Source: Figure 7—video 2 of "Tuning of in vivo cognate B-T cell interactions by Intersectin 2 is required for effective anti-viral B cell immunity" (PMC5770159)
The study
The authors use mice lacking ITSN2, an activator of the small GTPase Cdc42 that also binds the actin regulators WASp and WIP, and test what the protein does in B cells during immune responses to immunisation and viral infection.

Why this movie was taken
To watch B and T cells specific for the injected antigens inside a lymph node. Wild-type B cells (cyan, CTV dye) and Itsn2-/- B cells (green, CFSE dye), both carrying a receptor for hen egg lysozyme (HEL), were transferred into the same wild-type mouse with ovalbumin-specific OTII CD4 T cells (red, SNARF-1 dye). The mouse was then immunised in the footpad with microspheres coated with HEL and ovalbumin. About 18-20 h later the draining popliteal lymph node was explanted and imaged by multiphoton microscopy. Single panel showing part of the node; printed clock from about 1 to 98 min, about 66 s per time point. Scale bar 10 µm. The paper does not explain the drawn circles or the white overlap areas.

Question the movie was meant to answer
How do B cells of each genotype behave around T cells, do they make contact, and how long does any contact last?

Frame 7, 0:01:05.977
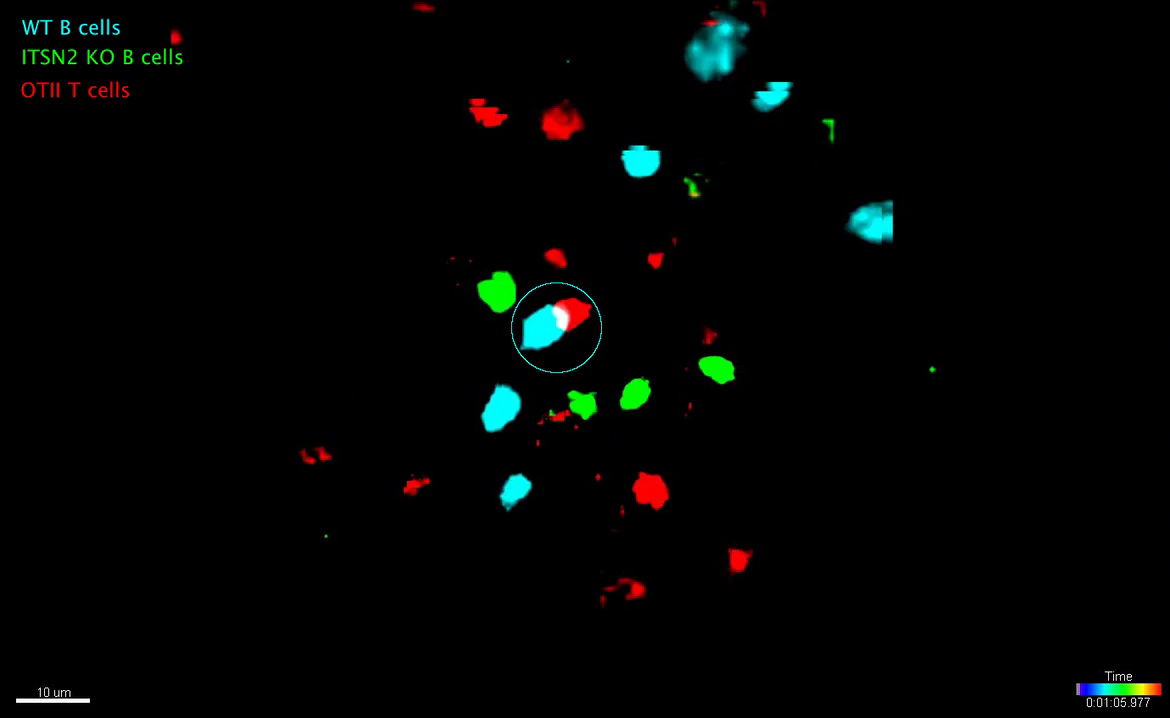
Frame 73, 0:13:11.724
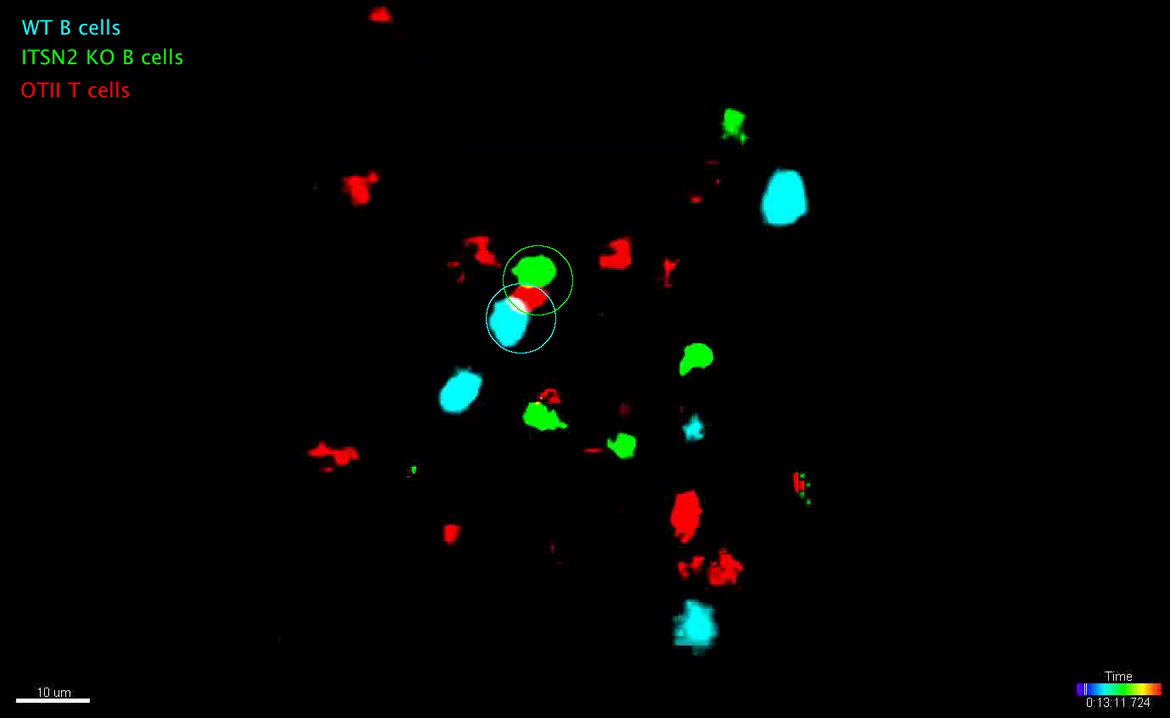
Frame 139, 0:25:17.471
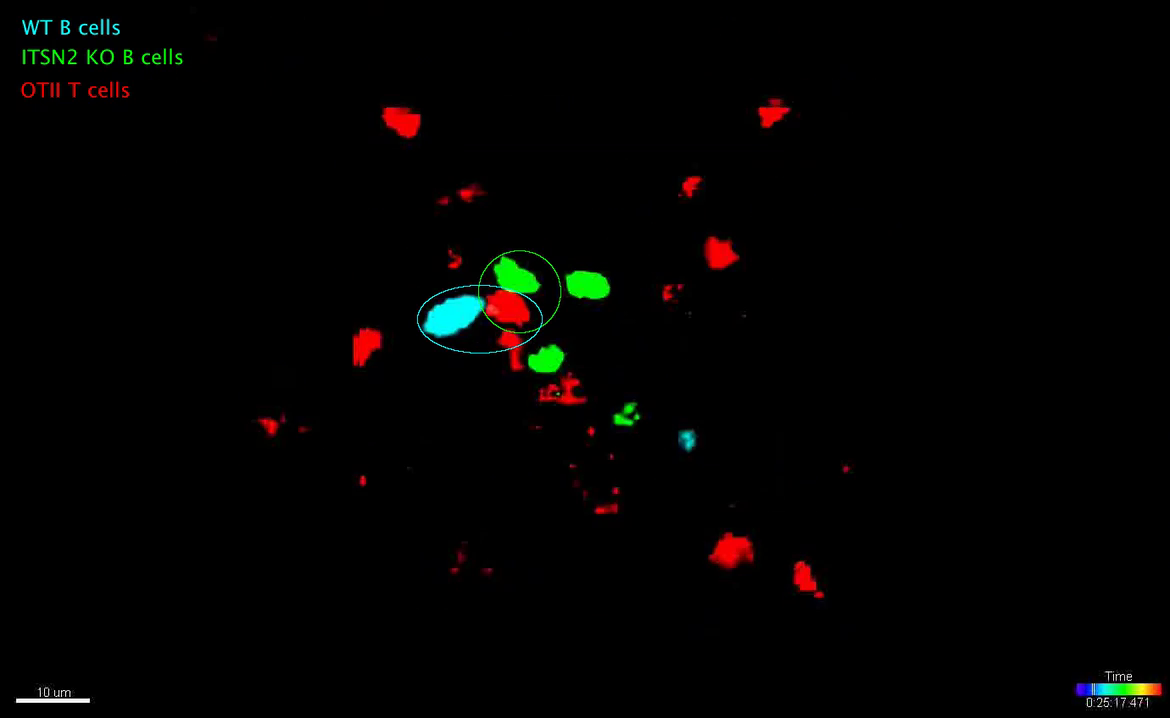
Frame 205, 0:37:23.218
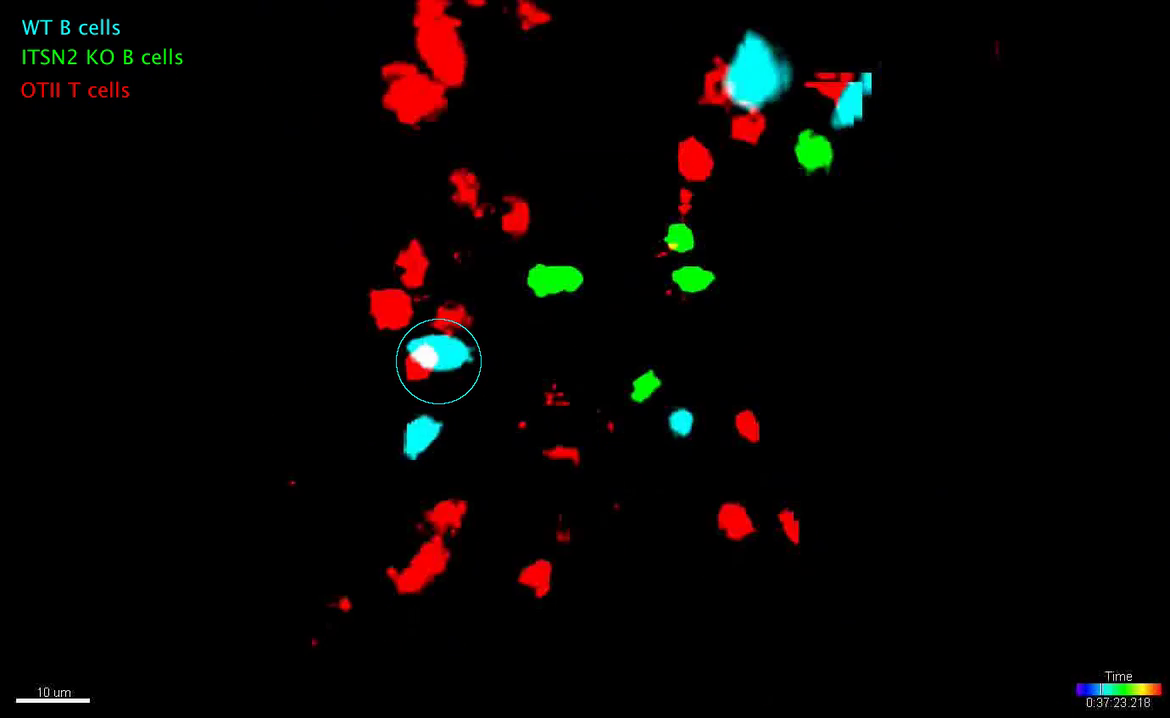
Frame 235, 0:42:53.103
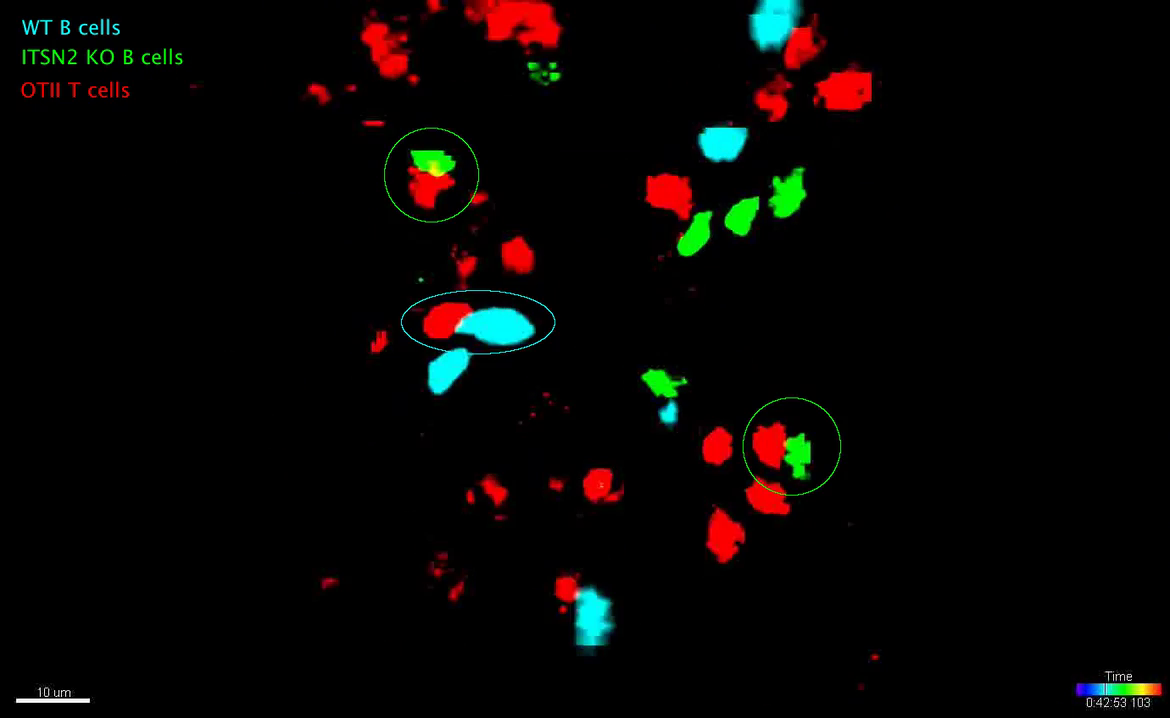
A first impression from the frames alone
Some T-cell-channel specks stay in one place for most of the movie and may not be T cells. Seen: a small speckled patch below the central cluster recurs at nearly the same place in frames from the start to about 95 min, while whole T cells move past it. A second speckled column recurs beside the right-hand wild-type pair through much of the second half. T cells normally crawl or change shape over such times (established knowledge). Inference: these could be autofluorescence, dye-laden debris inside a resident macrophage or stromal cell, or a resident cell carrying microspheres. This matters in two ways: some B-cell contacts with 'T-cell fragments' would be false, including early ones of a knockout lying at the patch, and a fixed antigen-bearing cell could be an unlabelled landmark for the B cells.

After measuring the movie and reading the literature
Fixed red specks are probably not T cells
One small red patch in this lymph-node movie stays put for about 98 minutes while T cells crawl past, so it is probably background glow or dye-filled debris in a resident cell rather than a moving T cell, a familiar nuisance in this kind of imaging.

What the specks are cannot be decided from this movie: there is no spectrum, depth, SNARF-free red image or macrophage label. What can be shown is that one of them does not behave like a T cell.

Red here should mean OTII T cells. A small broken patch below the central cluster is present in 87 of 90 time points, over about 98 minutes. In windows of equal length its centre wanders 0.2-0.7 um, while T-cell-sized red objects wander 1.2-6.3 um; none of 33 windows, from 21 tracks, was as still. The measuring window caps the patch's apparent movement, but at well above the value found. T cells touch or cross the patch in 11 points and leave it behind. Small components in green and cyan show nothing as persistent. So the observation is confirmed for the patch. The speckled column needs correction: it consists of clusters visible from the start, persistent at 0.59-0.71, and they creep by 2-6 um.

I infer immobile background: an autofluorescent resident cell, or SNARF-labelled remains held by one or trapped in tissue. The closest control is video 1, an unimmunised node without SNARF cells. Its tiny gray-channel specks keep their places for over half an hour once slow drift is allowed for. They could still be debris of dye-labelled B cells, so they show that fixed specks occur without SNARF or immunisation and no more. Against autofluorescence, green inside the patch is not enriched, though channel subtraction weakens that test. A dead T cell left in place is not excluded.

The two proposed consequences are weaker. Knockout cells touch the patch in 16 of 90 points, but I saw no author circle centred on it. Under the paper's 10 um spot rule an accepted false spot would matter; whether any was accepted is unknown. As a landmark, the patch has many knockout visits for the field as a whole but an ordinary number for its neighbourhood. Wild-type cells linger near the upper column, but that is essentially one pair.

The retrieved passages of the paper do not mention the specks, though some are visible in Figure 7D. The nearest work I opened identifies lymph-node macrophages by autofluorescence; others describe stationary macrophages collecting dead-cell fragments and filters discarding non-motile tracks. This is a sound caution about counting red fragments as T cells, not new biology.

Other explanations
1. A stalled, dying or very dim T cell thresholded into pieces (about 10%). For: right channel; intensity fades and returns. Against: 0 of 21 T-cell tracks as still at matched duration; never T-cell-sized except while another red object touches it. A dead T cell left in place merges with the 'SNARF remains' reading and cannot be excluded.
2. Depth or edge slices of motile T cells (about 3%). Likely for many transient specks; does not explain persistence 0.90 at one place.
3. Detector, compression or display artefact (about 2%). Against: the patch fades and returns, other sites creep separately. But fast jitter is mostly uncorrelated between sites, so common tissue movement was not demonstrated either.
4. Fluorescent antigen beads (under 2%): Methods list unlabelled or AlexaFluor 647 beads, neither expected to be bright at 590-650 nm (inference). A resident cell with unlabelled beads is untestable.
5. Landmark for B cells: knockout cells touch the patch in 16 of 90 points, wild type in 1. Random positions give a knockout median of 3, 90th percentile 15, 95th 20, and nearby positions reach 47. So knockout visits are high for the whole field but ordinary locally; attraction not shown.

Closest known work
Nearest: PMC4358226 (opened at matching passages): two-photon popliteal node imaging with macrophages identified by their autofluorescence, near dendrite-like red antigen-bearing structures. Same: red or autofluorescent resident structures among lymphocytes. Differs: tumour protein antigen, no SNARF. Left as new: only that this particular movie contains such a patch, which is a caution and not a discovery.
PMC7614509 (opened): tingible body macrophages are stationary and capture dead-cell fragments; stationary macrophages used as drift markers. Differs: germinal centre, labelled macrophages.
PMC4431811 (opened): length and displacement filters discard non-motile tracks in some node data sets. Differs: does not identify the objects.
Opened without relevant text: PMC10947543, PMC4574315, PMC9261404, PMC7050419.

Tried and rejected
My first draft said slow T cells overlap the patch's stillness over short windows; the matched test shows they do not (0 of 33). It also read video 1's gray specks as equally bright in all colours; gray is simply that movie's WT display colour, so that was withdrawn. Green-in-patch test: not enriched. Shared-jitter test: near zero, best 0.46 in one axis of one pair. Landmark test: negative locally. False contacts: by eye no author circle is centred on the patch, while the ring-pixel count was confounded by green cells. At the 10 um rule some knockout cell is in range of the patch in 41 of 90 points (runs 0-28, 81-89) and a wild-type cell in 18, but these are not single-cell contacts, and at 5 um no run reached 5 points. First script ran out of memory.

